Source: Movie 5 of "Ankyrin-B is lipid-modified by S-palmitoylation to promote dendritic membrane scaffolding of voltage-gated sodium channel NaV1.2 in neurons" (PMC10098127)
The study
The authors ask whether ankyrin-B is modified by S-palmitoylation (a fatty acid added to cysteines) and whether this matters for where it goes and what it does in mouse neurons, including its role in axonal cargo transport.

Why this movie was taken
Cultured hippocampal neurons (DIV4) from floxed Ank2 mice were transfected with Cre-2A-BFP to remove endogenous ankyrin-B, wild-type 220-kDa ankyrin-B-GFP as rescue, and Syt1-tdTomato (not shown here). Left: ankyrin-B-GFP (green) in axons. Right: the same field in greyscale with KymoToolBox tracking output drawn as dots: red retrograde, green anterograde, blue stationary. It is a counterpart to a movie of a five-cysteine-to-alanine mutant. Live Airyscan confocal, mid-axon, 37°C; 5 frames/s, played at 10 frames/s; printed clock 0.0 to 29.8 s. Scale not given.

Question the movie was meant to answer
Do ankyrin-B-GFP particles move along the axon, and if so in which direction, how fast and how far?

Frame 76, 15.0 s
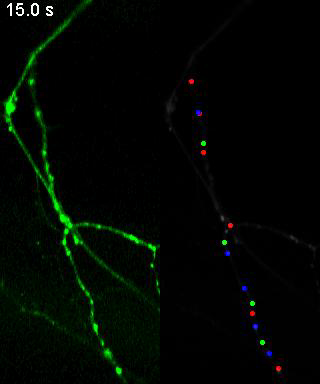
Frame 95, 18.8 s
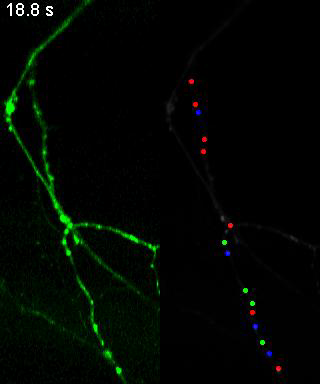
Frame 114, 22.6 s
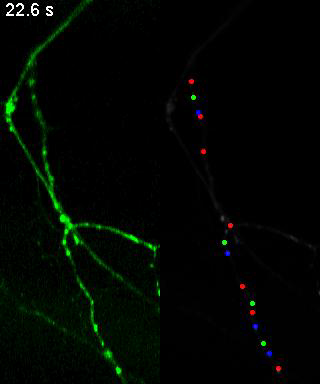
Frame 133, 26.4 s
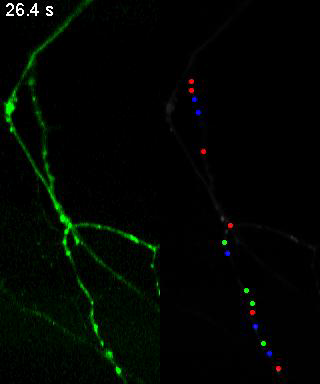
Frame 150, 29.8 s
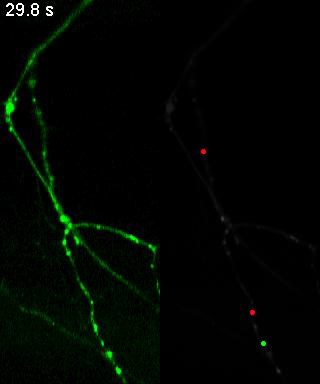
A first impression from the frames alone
A varicosity stays dim after one carrier leaves, and seems to brighten briefly as a second passes. The ankyrin-B-GFP signal stretches out of the swelling at about 17.6-18.6 s. The swelling then looks dimmer and more diffuse, while a compact spot settles farther upstream. In the close-ups the swelling looks somewhat more compact again around 22.8-23.8 s, when the second retrograde carrier overlaps it, and diffuse afterwards. If real, much of the apparent bead was one parked carrier rather than locally anchored cortical ankyrin-B, and the surrounding pool did not refill it within about 10 s. This would turn a static-looking bead into temporary cargo storage.

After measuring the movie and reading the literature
A moving carrier pauses in a lasting bead
A bead on the axon dims when a carrier leaves it, but that carrier had merged with the bead only about six seconds earlier, so the bead existed before its visit and remained after it.

What cannot be shown comes first. There is no single-label control, so the green label on the carrier is not proven to be ankyrin-B: green follows red almost linearly along the branch, although the noise is independent and the shaft has a different ratio. Nor can this recording say what the lasting bead is made of. Its only independent ankyrin-B-GFP cell, the mutant, shows no full visit (0 of 1).

The observation is real for this one swelling. Relative to neighbouring beads its brightness falls from 1.24 to 0.92 just after 18.2 s, while a compact spot slides upstream and settles. The drop holds with three choices of reference, at 19-26% in green and 26-29% in red. The brief brightening at about 23 s exceeds all 35 other late windows in both channels and coincides with the second carrier; three other beads show none. Movie 3, the Syt1 channel of the same field, gives the same sequence.

The first reading began too late in the movie. The kymograph shows the carrier as a separate bump at the start; it shuttles, merges at about 12.5 s and leaves at 18.2 s. The bead was there before the merger and after the exit. During the visit the carrier supplied 19-29% of total brightness, or 25-44% of the part above the shaft depending on method. Thus 'a substantial part was one parked carrier' is fair for about six seconds, but a bead made by storage is not. Missing refill needs no explanation: the visitor left with roughly what it brought.

Some measurements fit poorly. Upstream gain exceeds the loss. One other bead dips 8.5% in green, suggesting a small focus change. The late green level above shaft is 13-15% below the early level, whereas red is not lower; exchange is possible but unproven.

Among three other cells, one shows a full visit: in the Syt1-only control, a punctum enters a bead, pauses and leaves. In that same cell two beads do depart almost entirely, so the first reader's idea can be true of other beads. The mutant shows an arrival only; the knockout shows no visit.

The source paper plots the event. Figure 5C traces the bead as stationary, a track joining and leaving it, and another crossing; the text read does not discuss it. Staras and colleagues described packets merging with and shedding from stable puncta. What remains is one brightness account of known transport behaviour.

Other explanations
A) The bead is mainly one stored carrier, emptied on departure. For: up to 42-44% of its excess leaves; and 2 beads in Movie 1 do behave so, falling from 1.84 to 0.52 and 1.67 to 0.43, close to shaft at 0.46 and 0.29. Against here: bead present at 0.98-1.02 before the merger and about 0.9 afterwards, to the end. Probability 0.05 for this bead.
B) Focus, drift or gain change as main cause. For: 8.5% green dip in the top bead. Against: the drop survives every reference choice (19-29%), and a spot appears upstream at that moment in both channels. Probability 0.02 as main cause; minor contribution likely.
C) Bleaching or saturation. Against: abrupt, local, after saturation ended. Probability <0.01.
D) Bleed-through makes the green carrier largely Syt1-tdTomato. For: green is linear in red along the branch (r=0.96-0.98, slope about 0.87). Against: frame-to-frame noise is nearly independent (r=0.07-0.23) and G/R is higher in shaft (1.4-2.7) than beads (0.9-1.3). These tests do not exclude bleed-through confined to the bright spots. Probability 0.15; it leaves the motion unchanged.
E) The visit also exchanged material with the bead. For: green late level 13-15% lower above shaft. Against: red not lower. Cannot tell; probability 0.1.

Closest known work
PMC2908741 (Staras 2010, opened) is nearest: mobile vesicle packets in hippocampal axons travel between stable puncta 'with both merging and shedding events'. Same: packets joining and leaving persistent puncta. Differs: synaptic terminals, synaptophysin or FM dye, no ankyrin-B.
PMC10098127 (source, opened): the same event drawn as tracks, without a brightness trace.
PMC5089861 (opened): ankyrin-B on moving organelles in fibroblasts, citing Lorenzo 2014 for axons; no swellings.
PMC4274267 (id recalled for Lorenzo 2014; not openable): contents unchecked.
PMC3362565, PMC7578807 (abstracts only): vesicles exchanging between boutons.
Left as new: only the brightness accounting of one ankyrin-B-GFP visit.

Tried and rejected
Rejected as main cause: focus or drift, bleaching, saturation, duplicated frames. Rejected for this bead: emptied storage, though 2 Movie 1 beads show it. Not settled: bleed-through, exchange with the bead. Withdrawn from my first version: 'related events in 3 of 3 other cells' (full visit 1 of 3), 'about a quarter' as the only estimate of the carrier's share, and the single 6-13% late shortfall (it differs by channel). Lorenzo 2014 not readable or found.

